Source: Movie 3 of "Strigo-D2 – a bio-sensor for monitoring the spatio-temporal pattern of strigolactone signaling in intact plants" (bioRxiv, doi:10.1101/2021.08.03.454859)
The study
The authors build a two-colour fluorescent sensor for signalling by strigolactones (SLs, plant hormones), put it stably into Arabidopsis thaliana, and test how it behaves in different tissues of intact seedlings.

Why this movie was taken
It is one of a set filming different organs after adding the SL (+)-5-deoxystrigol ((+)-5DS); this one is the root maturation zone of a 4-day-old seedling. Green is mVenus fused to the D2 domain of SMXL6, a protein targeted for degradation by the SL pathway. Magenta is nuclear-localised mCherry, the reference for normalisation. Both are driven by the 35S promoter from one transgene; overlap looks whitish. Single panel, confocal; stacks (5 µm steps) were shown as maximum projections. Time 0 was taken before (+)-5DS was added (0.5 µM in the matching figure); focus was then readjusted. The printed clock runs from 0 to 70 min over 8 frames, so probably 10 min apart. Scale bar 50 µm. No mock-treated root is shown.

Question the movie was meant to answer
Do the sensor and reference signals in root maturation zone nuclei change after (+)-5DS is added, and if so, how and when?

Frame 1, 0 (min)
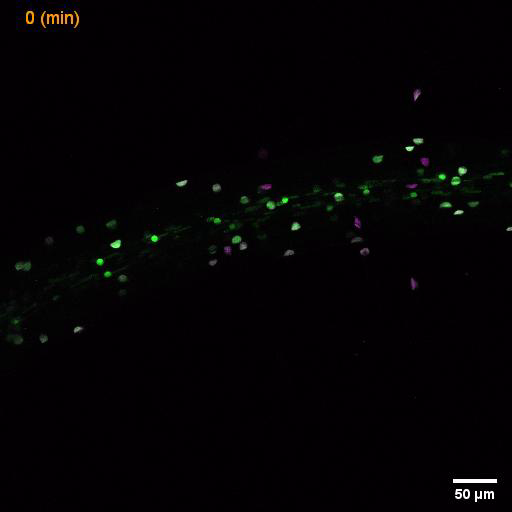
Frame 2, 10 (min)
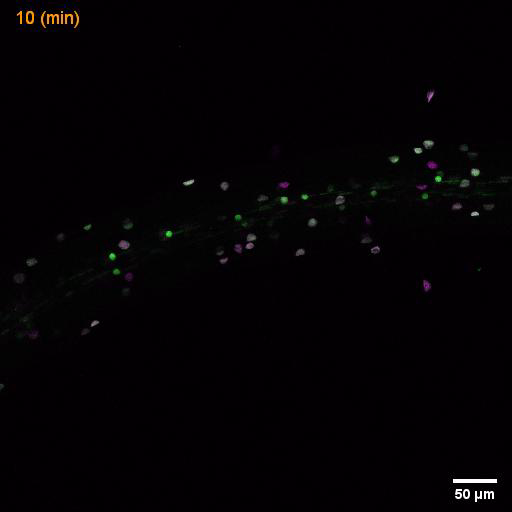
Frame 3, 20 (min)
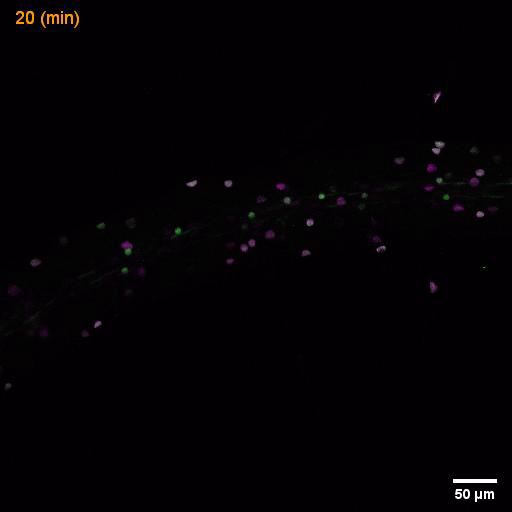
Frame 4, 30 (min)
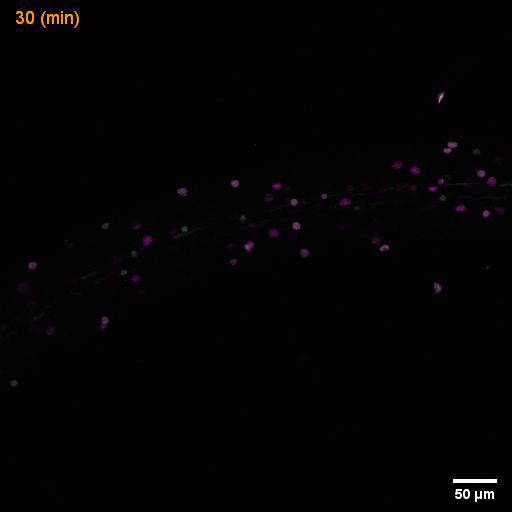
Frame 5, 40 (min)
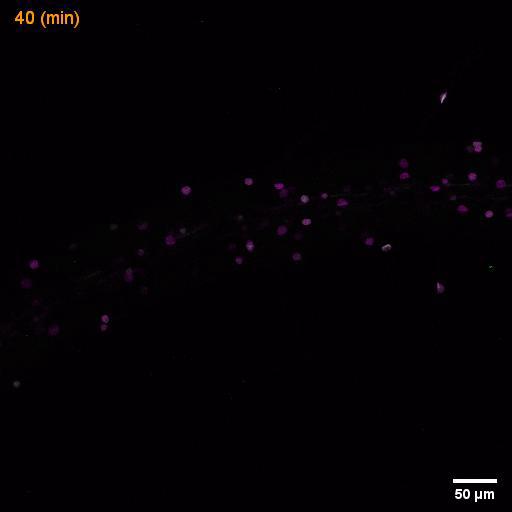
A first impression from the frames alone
Nuclear migration seems to switch on or speed up 10-20 min after treatment. Seen: several nuclei hold nearly constant positions relative to the outlying bodies early on, then move. A nucleus near the lower root margin stays put through 20 min, moves roughly 15-20 µm along the root by 40 min, then drifts back by 70 min. A nucleus just above it makes its largest jump between 20 and 30 min. An mCherry-dominated nucleus on the upper flank creeps first and moves fastest at 20-40 min. Known: actin and myosin XI-i move root nuclei. Inference: strigolactone, mounting or stimulation by handling may mobilise nuclei. The onset falls within sensor clearance, but that does not show cause. The estimates are rough, from the contact sheets.

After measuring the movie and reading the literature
Some root nuclei move faster 20-40 minutes in
In one hormone-treated root, 12 of 17 hand-followed nuclei moved more between 20 and 40 minutes than in the first 20, but automatic checks show little or no such rise and no untreated film exists to say why.

No mock film, pre-treatment baseline or mutant exists here, so the cause of any change in nuclear movement cannot be tested. The mechanism below is inference.

Nuclei in mature root cells are carried on actin and can respond to touch and light. The first reader proposed that in this strigolactone-treated root they begin moving, or speed up, at 10-20 min.

The three named movements are real. After registering to two bodies outside the root, the lower-margin nucleus goes out about 17 µm by 40 min and returns by 70 min; its neighbour jumps 21 µm at 20-30 min; the upper magenta nucleus covers 23 and 16 µm in the 20-40 min intervals. Only the first is nearly still before 20 min. Neighbouring nuclei move differently, so drift cannot be the whole cause.

Among 17 hand-linked nuclei, 12 move more at 20-40 than at 0-20 min (8.7 against 4.2 µm per 10 min, p=0.027 for a window chosen after seeing the data). Permuting intervals gives p=0.011 for a quiet start, 0.045 without ambiguous links. The 10-20 min interval is the quietest of all. Later speed does not differ significantly from early speed (p=0.26), and largest steps fall anywhere from 0 to 60 min. This is at most a weak hump in one root.

Several measures go against even that. Automatic linking has flat medians, and link-free persistence of outer nuclei is lowest at 0-10 min, the reverse of a quiet start. Only the automatic fraction of steps >12 µm shows a small hump. A stele control had apparent steps up to 8.8 µm. Neither the hypocotyl nor the cotyledon movie shows a delayed rise (0 of 2).

Many nuclei also lose a flattened outline (median axis ratio 0.51 to 0.89). Colour compression as green fades explains part of it (0.60-0.72 simulated from frame 1), and focus may add more. The hypocotyl does this more slowly.

Methods say the seedling was clamped under mesh and medium was pipetted through it, with refocusing after t0, so the first interval is not a clean baseline. The nearest known work is the nuclear-movement review PMC3982112; MAX2 effects on actin and endosomes (PMC4339606) concern other cargo over two days. Source Figs 2, 5, 7, S2 and S3 show intensities, ratios or endpoint images, never nuclear motion.

Best reading: ordinary asynchronous nuclear motility, perhaps raised by handling, with chance and link selection a strong rival. A mock time-lapse at 1 min sampling with a baseline would decide.

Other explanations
1) Chance bursts plus hand-link selection, no real rise in the population: for, flat medians and link-free measure, post hoc window, no rise in 2 of 2 other movies; against, permutation p 0.011-0.045. About 35%.
2) Strigolactone signalling mobilises nuclei: for, rise falls within sensor clearance; hypocotyl rounding is later, as is its sensor response; MAX2 affects root actin and endosomes. Against, no mock or mutant, one root, motion does not repeat in 0 of 2 other treated organs. About 8%.
3) Registration, refocus or projection artefact alone: for, refocus between t0 and t1, tissue shift, hidden z motion. Against, neighbouring nuclei move differently by 10-27 µm while outside bodies move 0.1-0.6 µm. About 7%.

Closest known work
Nearest: PMC3982112 (opened), review: nuclei in differentiated plant cells move on actin; myosin XI-i/WIT act in Arabidopsis root hairs; mechanical and light stimuli trigger movement. Same kind of movement. Left as new: only the uncontrolled timing in one strigolactone-treated root. 
PMC4339606 (opened): MAX2-dependent actin bundling and slower endosomes in low-phosphate roots at 48 h; different cargo, time scale and direction. 
PMC8774841 (opened): published source, ratios only. 
PMC13596882 (abstract only): nuclear steps in root hair precursor development, not treatment-triggered. 
PMC8293678 (abstract only): GR24 and cortical microtubules in hypocotyl.

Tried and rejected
Drift alone: rejected. Onset at 10-20 min: rejected; it is the quietest of all seven intervals (mean 3.9 µm, 1 of 17 nuclei >8 µm). Lasting switch: not supported (early vs late p=0.26). Automatic linking and link-free persistence: mostly flat, against a population rise; they favour short steps and include central nuclei, and I did not test whether they would recover a planted jump. Rounding as purely codec: the simulation explains part only; focus loss not excluded. The bodies and half-moon nucleus that stayed flatter are imperfect controls because they keep green signal; the lower body itself went from 0.49 to 0.64.

